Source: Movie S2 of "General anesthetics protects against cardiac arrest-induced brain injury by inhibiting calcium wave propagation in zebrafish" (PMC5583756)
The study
The authors stop the heart of living zebrafish larvae by pressing on it with a glass micropipette, image neuronal calcium in the brain, and test whether pretreatment with the general anesthetics midazolam or ketamine changes brain activity, cell death, survival and swimming.

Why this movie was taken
It is the cardiac arrest example, paired with a control movie (Movie S1). The larva is Tg(HuC:GCaMP5), 7 days post-fertilization, not anesthetized, embedded on its side in 1% low melting point agarose. GCaMP5 reports calcium in neurons (brighter when calcium rises). One greyscale confocal panel, apparently the lateral view of the brain used in the paper; 10x objective. The methods give acquisition at 1–2 Hz, with 20 min of imaging before arrest and about 1 h after. No clock or scale bar is visible in the frames supplied, and the part of the recording shown and the playback rate are not stated.

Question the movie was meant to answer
Does neuronal calcium in the brain change after cardiac arrest, and if so, where, when and in what pattern?

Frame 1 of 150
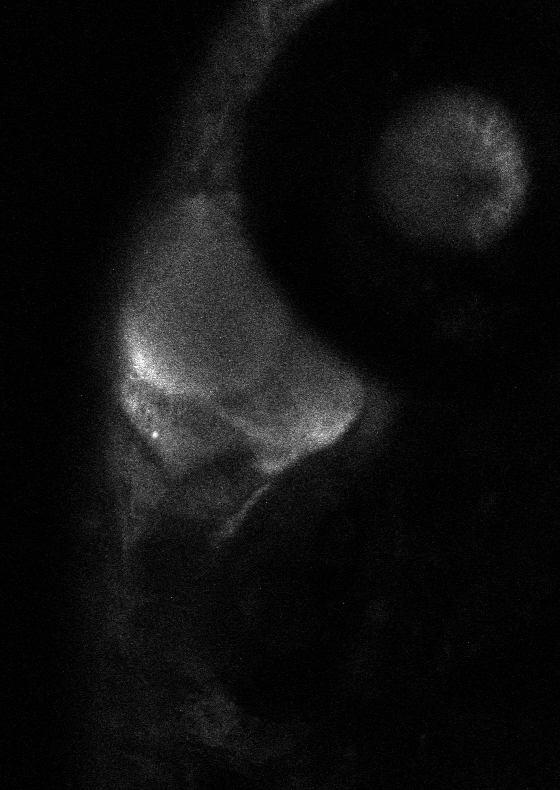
In this living larva, neurons throughout the brain and retina carry GCaMP5 under the HuC promoter, so brightness reflects both how much indicator they express and their cytosolic calcium. Rostral is up and dorsal left: forebrain tissue curves past the pigmented eye, where retinal neurons glow through the pupil. The large rounded mass behind it is probably the optic tectum, with the cerebellum and hindbrain caudally. The ventral lobe is harder to assign, either ventral midbrain or cranial ganglia, and the thin process leaving it is probably a nerve or axon bundle skirting the dark ear region.

Neurons normally keep resting calcium around 100 nM through ATP-driven pumps and Na⁺/Ca²⁺ exchange, which depends on the Na⁺/K⁺-ATPase. Stopping the heart cuts delivery of oxygen and glucose by blood, though at this size some oxygen still diffuses through the skin. The experiment asks whether neurons then fall silent or lose calcium control, and where that begins.

For now, signal is low and diffuse over most of the tectum, with stronger signal at its caudodorsal border and along the ventral lobe's margin, plus one bright spot, possibly a cell, in the hindbrain. This looks like a resting brain, but a single frame cannot separate activity from dense expression, nor show whether the heart is beating.

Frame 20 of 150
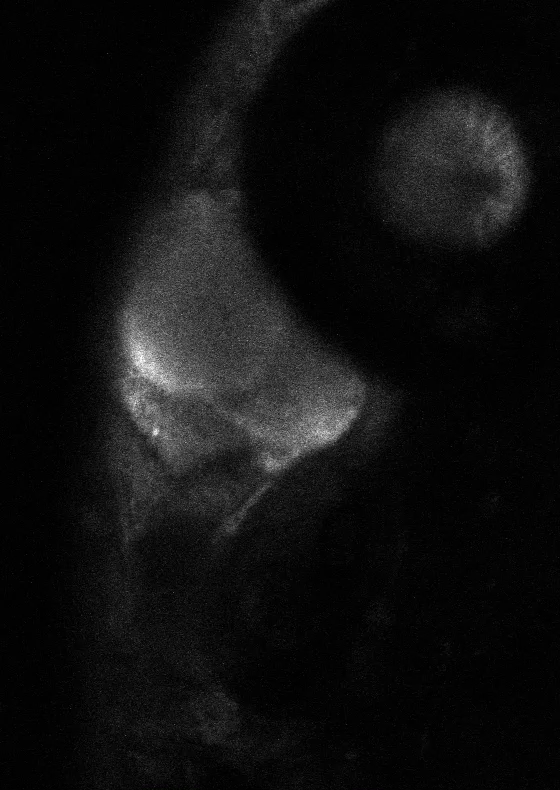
The brain holds its calcium steady over this interval. GCaMP5 signal in the tectum, ventral lobe, hindbrain and retina keeps the same level and pattern, with no wave, no regional rise and no general dimming beyond a few percent. Pumps and exchangers are therefore probably still keeping pace with calcium entry, as expected if neurons still have ATP. That fits the period before arrest, but early ischemia could look the same until energy reserves run down, and the heart is not visible here.

The caudodorsal tectal border, the ventral lobe's margin and the hindbrain spot stay bright throughout, which favours dense expression or a lasting high indicator level over transient activity. Single cells need not be silent: one small spot behind the ear, at the edge of the caudal hindbrain or in a neighbouring cranial ganglion, brightens at frame 10 and again at 14–15, each time for only a frame or two while the tissue around it stays unchanged. Brief firing in one neuron would look like this. Elsewhere, sparse firing would be averaged away in the diffuse tissue signal.

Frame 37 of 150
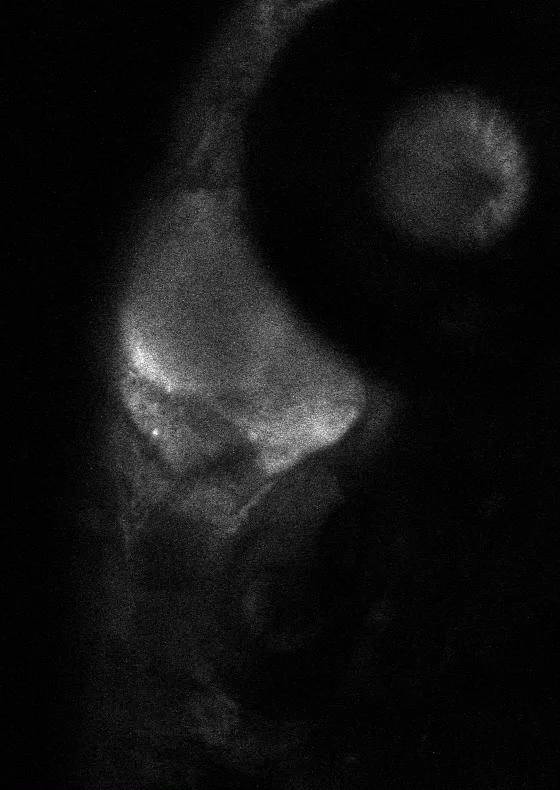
Neurons in the ventral lobe, the ventral tectum and the adjoining hindbrain now give a stronger GCaMP5 signal, the first regional change in this recording. It is a ramp that accelerates: barely visible until about frame 30, then steeper, leaving the lobe's interior and the ventral tectum about a third brighter and tissue between the lobe and the ear about twice as bright. Hindbrain beside the thin process brightens by more than half, mostly in the last few frames. The caudodorsal tectal border, forebrain and retina stay about the same, so a uniform brightness change is unlikely. Tissue outlines move very little, and those around the ear brighten in place, so a focal shift is unlikely to be the main cause.

If this is calcium, neurons there are probably firing more together or beginning to take in or release more than their pumps can clear. Failing ATP supply after arrest could cause either, as a gradual potassium or glutamate build-up would. A burst in a healthy, unanesthetized larva is possible, but it would more usually begin abruptly and then decay.

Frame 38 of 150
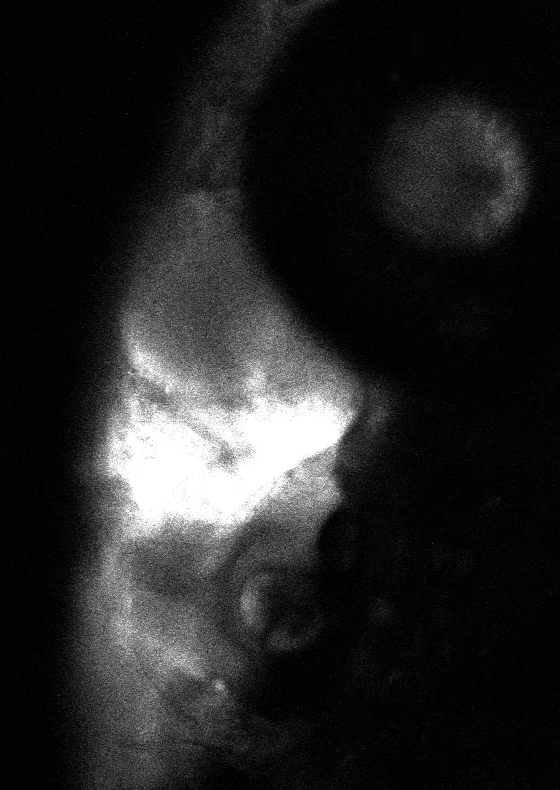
Hindbrain neurons have taken on a massive calcium load almost in unison. Within one frame, GCaMP5 saturates across the rostral hindbrain, probably including the cerebellum, and most of the ventral lobe, and the caudal hindbrain brightens about sevenfold without saturating. The rise stops sharply at the caudal edge of the tectum and short of the lobe's tip. The rest of the tectum, the forebrain and the retina barely change, so a general increase in illumination or gain is ruled out. The previous ramp in the same tissue therefore looks like the onset.

Such a large, regional rise suggests mass depolarization. If the heart has stopped, failing Na⁺/K⁺-ATPase would let neurons depolarize, opening voltage-gated calcium channels and releasing glutamate that recruits neighbours, as in anoxic depolarization in other brains. A seizure-like burst could look similar at first. The dimmer caudal hindbrain and ear region may include scattered light, but the streaks and gaps there look like tissue of its own, and the single cell behind the ear is bright too. Saturation hides the peak, and the jump is too fast here to show an origin or direction.

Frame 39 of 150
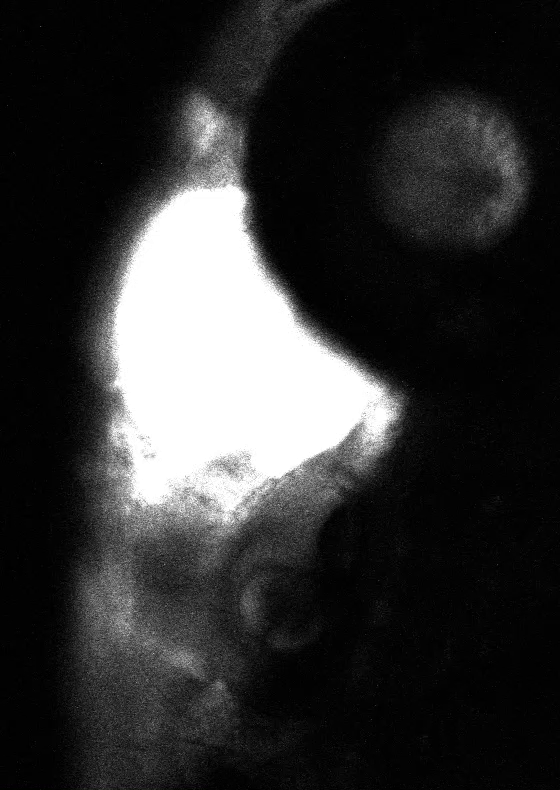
Neurons of the tectum have now joined the calcium surge: GCaMP5 goes from dim to saturated across the whole tectum within one frame, and the ventral lobe saturates out to its tip. The sequence, hindbrain first and tectum next, shows recruitment moving rostrally. A small group of neurons just rostral to the tectum, perhaps habenula or dorsal forebrain, also brightens. So does a cluster just ventral to the lobe's tip, between eye and ear, several-fold in this one frame; its place suggests the trigeminal ganglion, so sensory neurons outside the brain may be recruited too. The retina hardly changes.

The hindbrain is already dimming behind the front: the caudal hindbrain has lost about a third of its gain and the caudal part of the rostral hindbrain about a quarter, even as the nearby tectum becomes brighter. Scattered light therefore cannot explain the caudal signal. Neurons there may still be clearing calcium, although acidosis also dims GCaMP.

Probably each depolarized region releases potassium and glutamate that trigger the next, as in spreading depolarization elsewhere, which moves at about 1.5–9.5 mm/min (PMC9259534). That fits only if a frame spans several seconds; at 1–2 Hz, crossing the tectum in one frame would favour faster synaptic spread. Drug-induced seizures in larval zebrafish run the other way, front to back (PMC6424556).

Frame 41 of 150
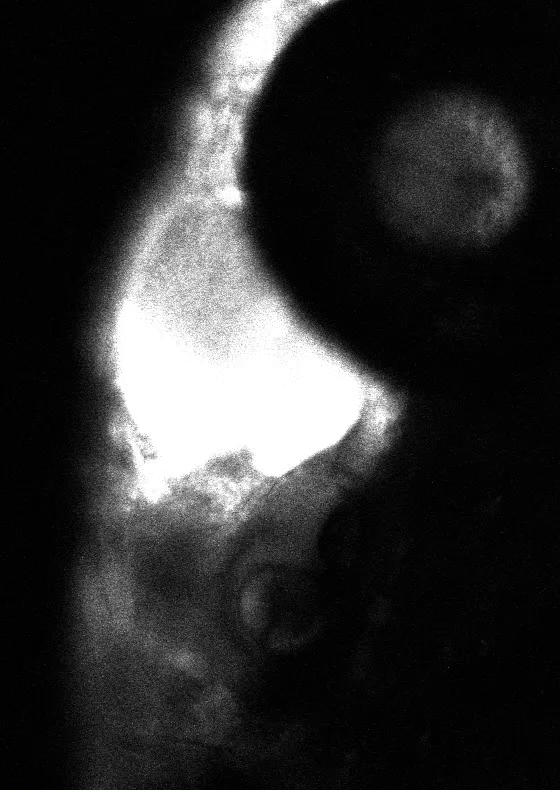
The calcium surge has reached the forebrain: neurons just rostral to the tectum brighten first, and one frame later GCaMP5 rises about sevenfold along the forebrain beside the eye. Recruitment in the order hindbrain, tectum, then forebrain fits a spreading event better than independent energy failure in each region. The retina shows no comparable jump, perhaps because only the optic nerve joins it to the brain.

Recovery does not simply follow the front. The caudal hindbrain has lost over half its gain, as expected at the rear of a wave, yet rostral tectal neurons, recruited later, are also falling from saturation. Between them the caudal tectum, the hindbrain just behind it and most of the ventral lobe stay saturated. Neurons at both ends may have peaked lower or cleared calcium faster; saturation hides which. Clearance would mean that their pumps and exchangers still have some energy, so ion control would not be wholly lost, although acid quenching of GCaMP5 could contribute.

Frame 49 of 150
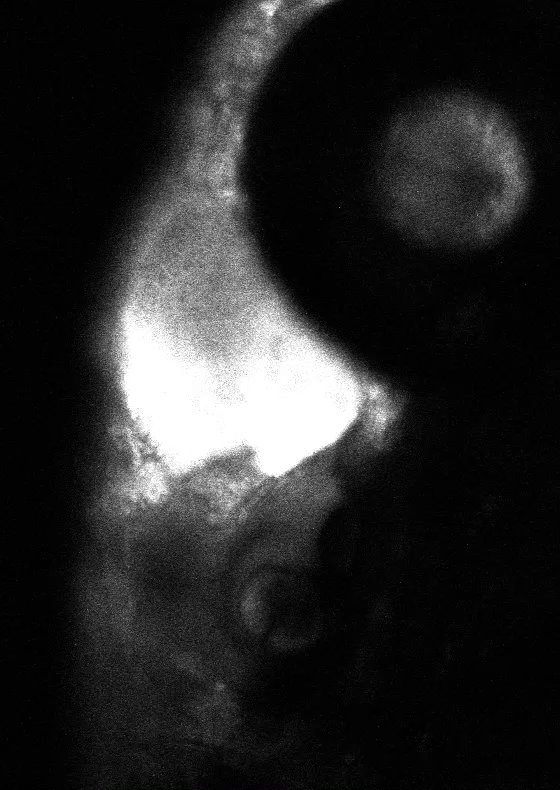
The surge has passed its peak in the forebrain and recruits no new tissue over this interval; neurons there have lost about 70% of their added GCaMP5 signal. Most of the fall comes in the first half of the interval and then slows, as calcium clearance would if pumps and exchangers were still working. The rostral tectum falls similarly, the caudal hindbrain is down to about a quarter of its gain, and the presumed cranial ganglion between eye and ear to rather more than half. The retina becomes slightly brighter, so bleaching or weaker illumination is unlikely, although local acidosis could still quench the indicator.

The forebrain was recruited after the hindbrain and tectum yet falls well before the caudal tectum, the hindbrain just behind it and the ventral lobe, which remain largely saturated. Time since recruitment therefore does not set the order of recovery. Neurons in that middle zone probably took on more calcium, or are clearing it more slowly or still depolarized; saturation would hide an early decline. A long plateau there would favour spreading depolarization over a brief synchronous burst, but its real duration is unknown without the playback rate.

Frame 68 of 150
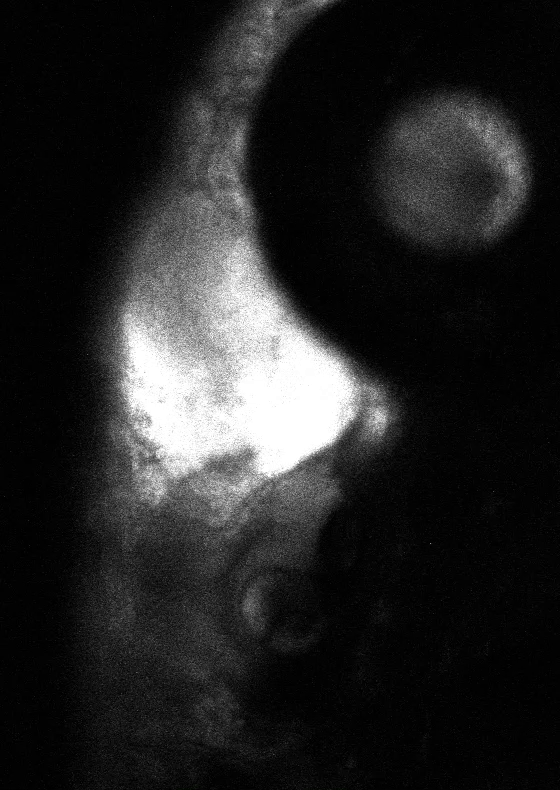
Calcium handling is now diverging within the midbrain. Central and dorsal tectal neurons slowly lose GCaMP5 signal: a dim cleft deepens into the saturated mass, and its caudodorsal edge breaks into patches as cells or small groups come off the plateau at different times. Dorsal hindbrain just behind fades a little, and the forebrain falls slightly further. The ventral lobe stays saturated, so its neurons probably carry a larger load or remain depolarized for longer.

Along the eye, ventral rostral tectum instead brightens gradually, by about half, and keeps that gain, so these neurons regain calcium after their first fall. This rise is far slower than the surge, suggesting calcium creeping up locally as pumping fails or potassium and glutamate spread from the lobe. The brain and ear also drift slightly, so swelling or a focal change could contribute.

The visible retina also brightens slowly, which argues against bleaching, but pump-driven clearance and acid quenching remain indistinguishable in the brain. Behind the ear, the single cell seen before the surge flashes at frames 54, 60 and 64 and goes dark between, so at least one neuron near the hindbrain probably still fires.

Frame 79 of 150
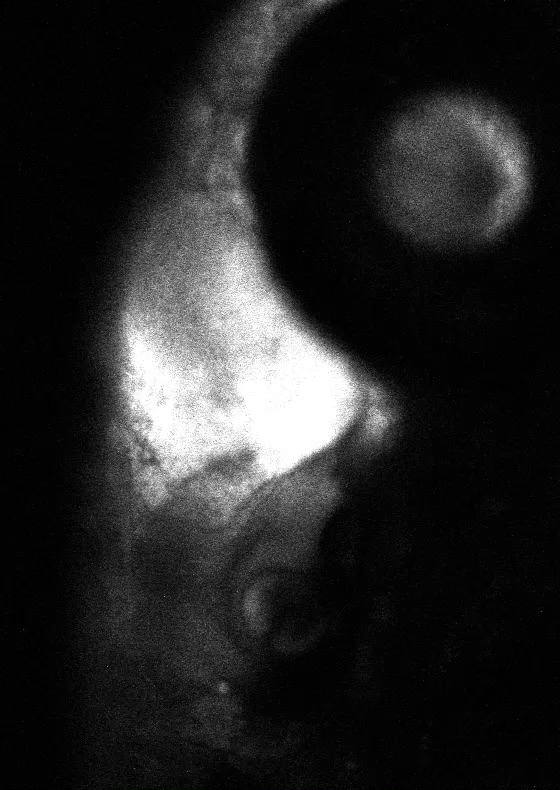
Tectal neurons keep losing GCaMP5 signal, but very slowly: the dim cleft widens a little and grainy, unsaturated patches spread through the dorsal and caudal tectum, with no new wave. The ventral lobe's core stays saturated, although its rostral boundary with the tectum is softening, so some neurons there may be starting to come off the plateau. The ventral tectum along the eye largely keeps its earlier gain, and the forebrain barely changes. In the retina, the crescent along the ventral side of the pupil brightens by about a sixth, fastest in the last few frames, while the rest changes little.

Recruitment took only a few frames, whereas the tectal decline has lasted dozens. Calcium therefore probably entered quickly through open channels and is now leaving by slow, energy-limited pumping, perhaps against continued leak. Acid quenching could give the same decline.

Behind the ear, the same single cell flashes at frames 69, 74 and 79, each time for a frame or two at one place in the tissue. Outlines drift only slowly there, so repeated calcium transients in one neuron fit better than a cell moving through focus.

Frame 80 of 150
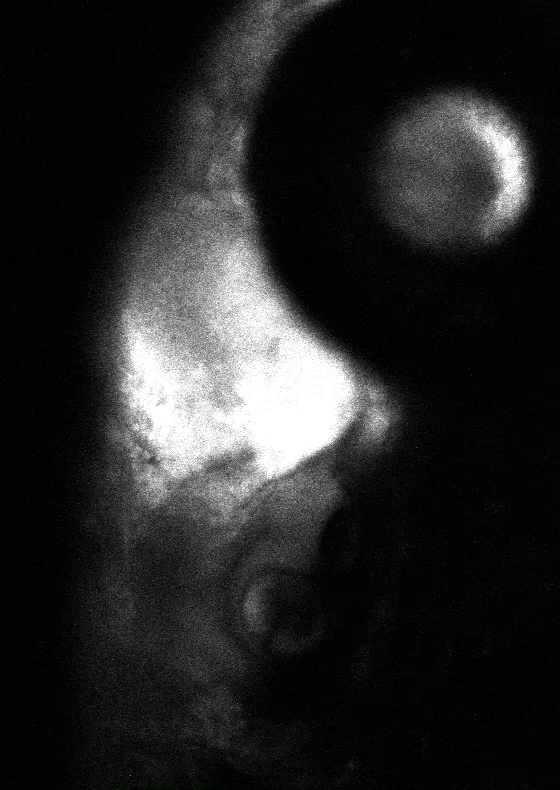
Retinal neurons have now joined the calcium response, about forty frames after the brain's surge. Within one frame, GCaMP5 rises by about three-quarters in the crescent of retina along the ventral side of the pupil, saturating in places, while the rest of the visible retina rises only slightly. The crescent keeps its shape and position, so eye rotation is unlikely, and the nearly unchanged tectum, ventral lobe and forebrain rule out a gain change.

A slow, accelerating rise in the same crescent came before this jump, as a ramp came before the hindbrain's, so mass depolarization at the end of a gradual build-up is a reasonable reading. The long delay argues against direct continuation of the brain wave. More likely, the retina reached its own threshold later, perhaps because oxygen diffusing through the cornea sustained it. A light-evoked burst is possible; persistence or spread across the retina would help decide.

The cell behind the ear is dark again after its one-frame flash.

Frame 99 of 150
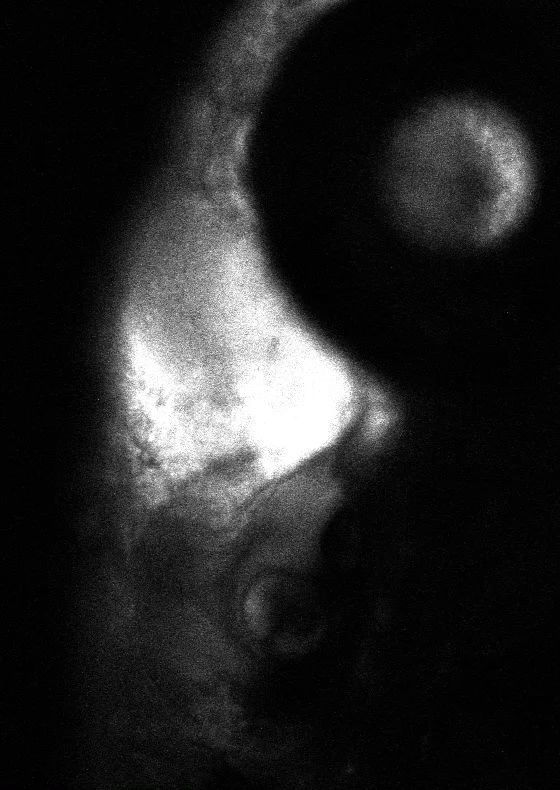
Retinal neurons are coming down from their calcium rise much faster than the midbrain. The ventral crescent loses about four-fifths of its jump in GCaMP5 within about six frames, then settles slightly above its level just before the jump. The rest of the visible retina also falls, a little below where it was. The response never spreads beyond the crescent. This quick fall suggests that retinal neurons can still clear calcium, so my proposal that the retina had crossed its own energy-failure threshold now looks less likely. A brief, local depolarization that pumps could reverse fits better, though acid quenching could contribute. The eye also drifts slightly, but the fall is mostly over before that shift becomes clear.

Tectal neurons continue their slow decline, with a little more dimming in the centre and where the lobe meets the eye, while the ventral lobe's core stays saturated. Midbrain neurons therefore remain heavily loaded or depolarized, or have too little energy to recover as the retina did. No new wave recruits the forebrain or caudal hindbrain.

The single cell behind the ear keeps flashing, at frames 82, 86, 90, 94 and 98, more closely spaced than after the surge. Its repeated returns to baseline mean that it, at least, still clears calcium between bursts.

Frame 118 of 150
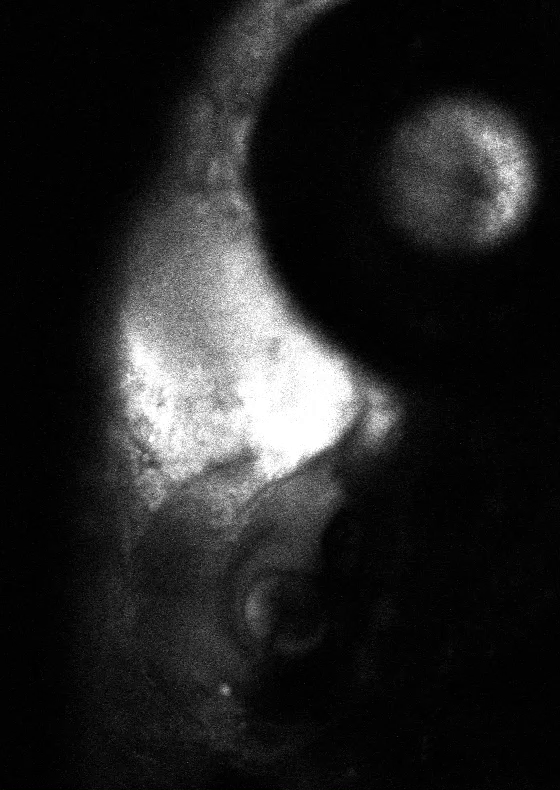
Midbrain neurons are still holding most of their calcium load, and no new wave recruits the brain. GCaMP5 stays saturated in the ventral lobe's core, while the central and caudal tectum and the hindbrain just behind it dim slightly. Recovery there is very slow, suggesting that calcium entry and removal are close to balance, probably because pumps have too little energy to restore rest.

The ventral retinal crescent instead brightens gradually, by about 15%, without repeating its steep jump. Its neurons may be slowly regaining calcium as leak outpaces pumping, so their earlier quick fall need not mean lasting recovery. Finer texture in the crescent and a slow drift of the eye make a small focal shift or tissue swelling an alternative.

The single cell behind the ear changes its pattern. It flashes at frames 100, 104–105, 108 and 112–113, then from 115 stays bright to the end of the interval. Closer flashes running into a lasting elevation would fit a neuron that fires more and more and then no longer restores its calcium; the surrounding tissue stays dim, so this is not a wave.

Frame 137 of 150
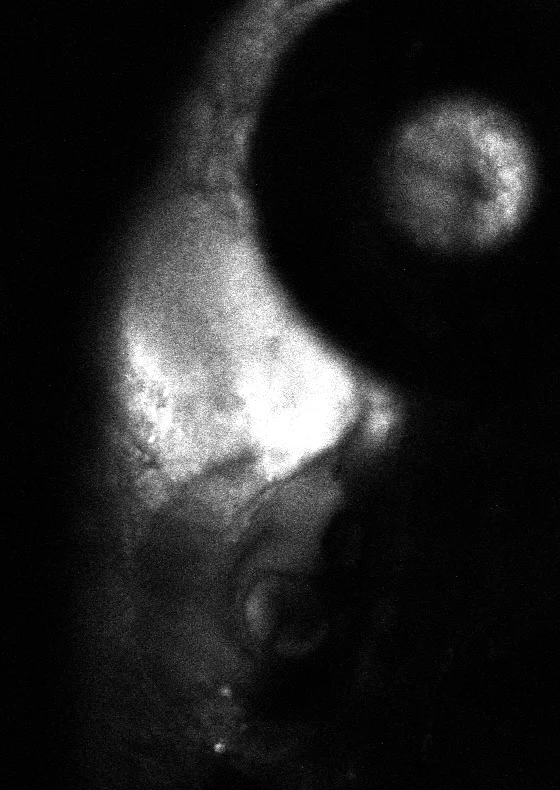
Midbrain neurons remain on their calcium plateau, well above the level before the surge, and no new wave recruits the forebrain or caudal hindbrain. The decline goes on slowly in the caudal tectum and the hindbrain just behind it, while the ventral lobe's core stays nearly saturated apart from slight graininess toward its rostral side. Removal is therefore probably only just outpacing entry, and saturation may still hide a decline in the core.

The retina is brightest in the ventral crescent, which hardly changes, while the rest brightens by about a fifth as finer texture and dark streaks sharpen across the pupil. That makes a focal or optical change more likely than I allowed, and weakens the case for renewed calcium leak.

The cell behind the ear stays bright throughout, fading only slightly, in contrast to its earlier flashes. A second, brighter spot appears further caudally in the last two frames. These are probably single neurons with independent calcium rises, still able to respond in tissue that the surge reached but that has since lost most of its gain. Neighbouring outlines barely move, so a focal shift is less likely.

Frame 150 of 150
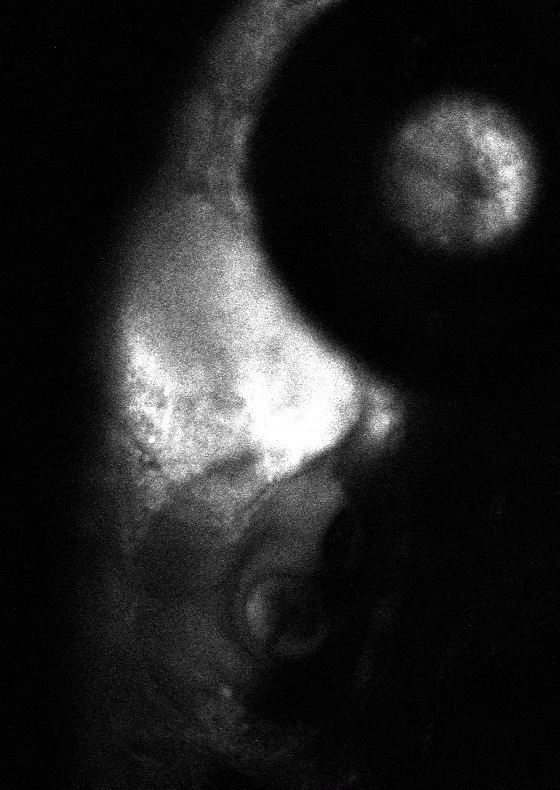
Midbrain neurons end the recording without having recovered. GCaMP5 stays well above its pre-surge level across the tectum, the ventral lobe and the hindbrain just behind the tectum, and no second wave appears. The caudodorsal tectum has come down furthest from saturation, with rather more than a third of its visible gain left. The lobe's core is slightly grainier and less uniformly saturated, so its neurons may at last be losing a little calcium, but so slowly that removal probably still only just exceeds entry. The forebrain holds its lower level, and the retina hardly changes.

Behind the ear, the newer spot fades over about four frames and is gone, while its neighbour persists but dims by about half. With surrounding texture nearly unchanged, a brief calcium rise in one cell seems likelier than a focal shift.

Overall, an abrupt surge recruited hindbrain, tectum and forebrain in turn, then left a long plateau in the tectum, ventral lobe and rostral hindbrain. That fits spreading depolarization with failing energy supply, although the movie shows neither the heartbeat, membrane voltage nor ATP, and cannot show whether these neurons die.

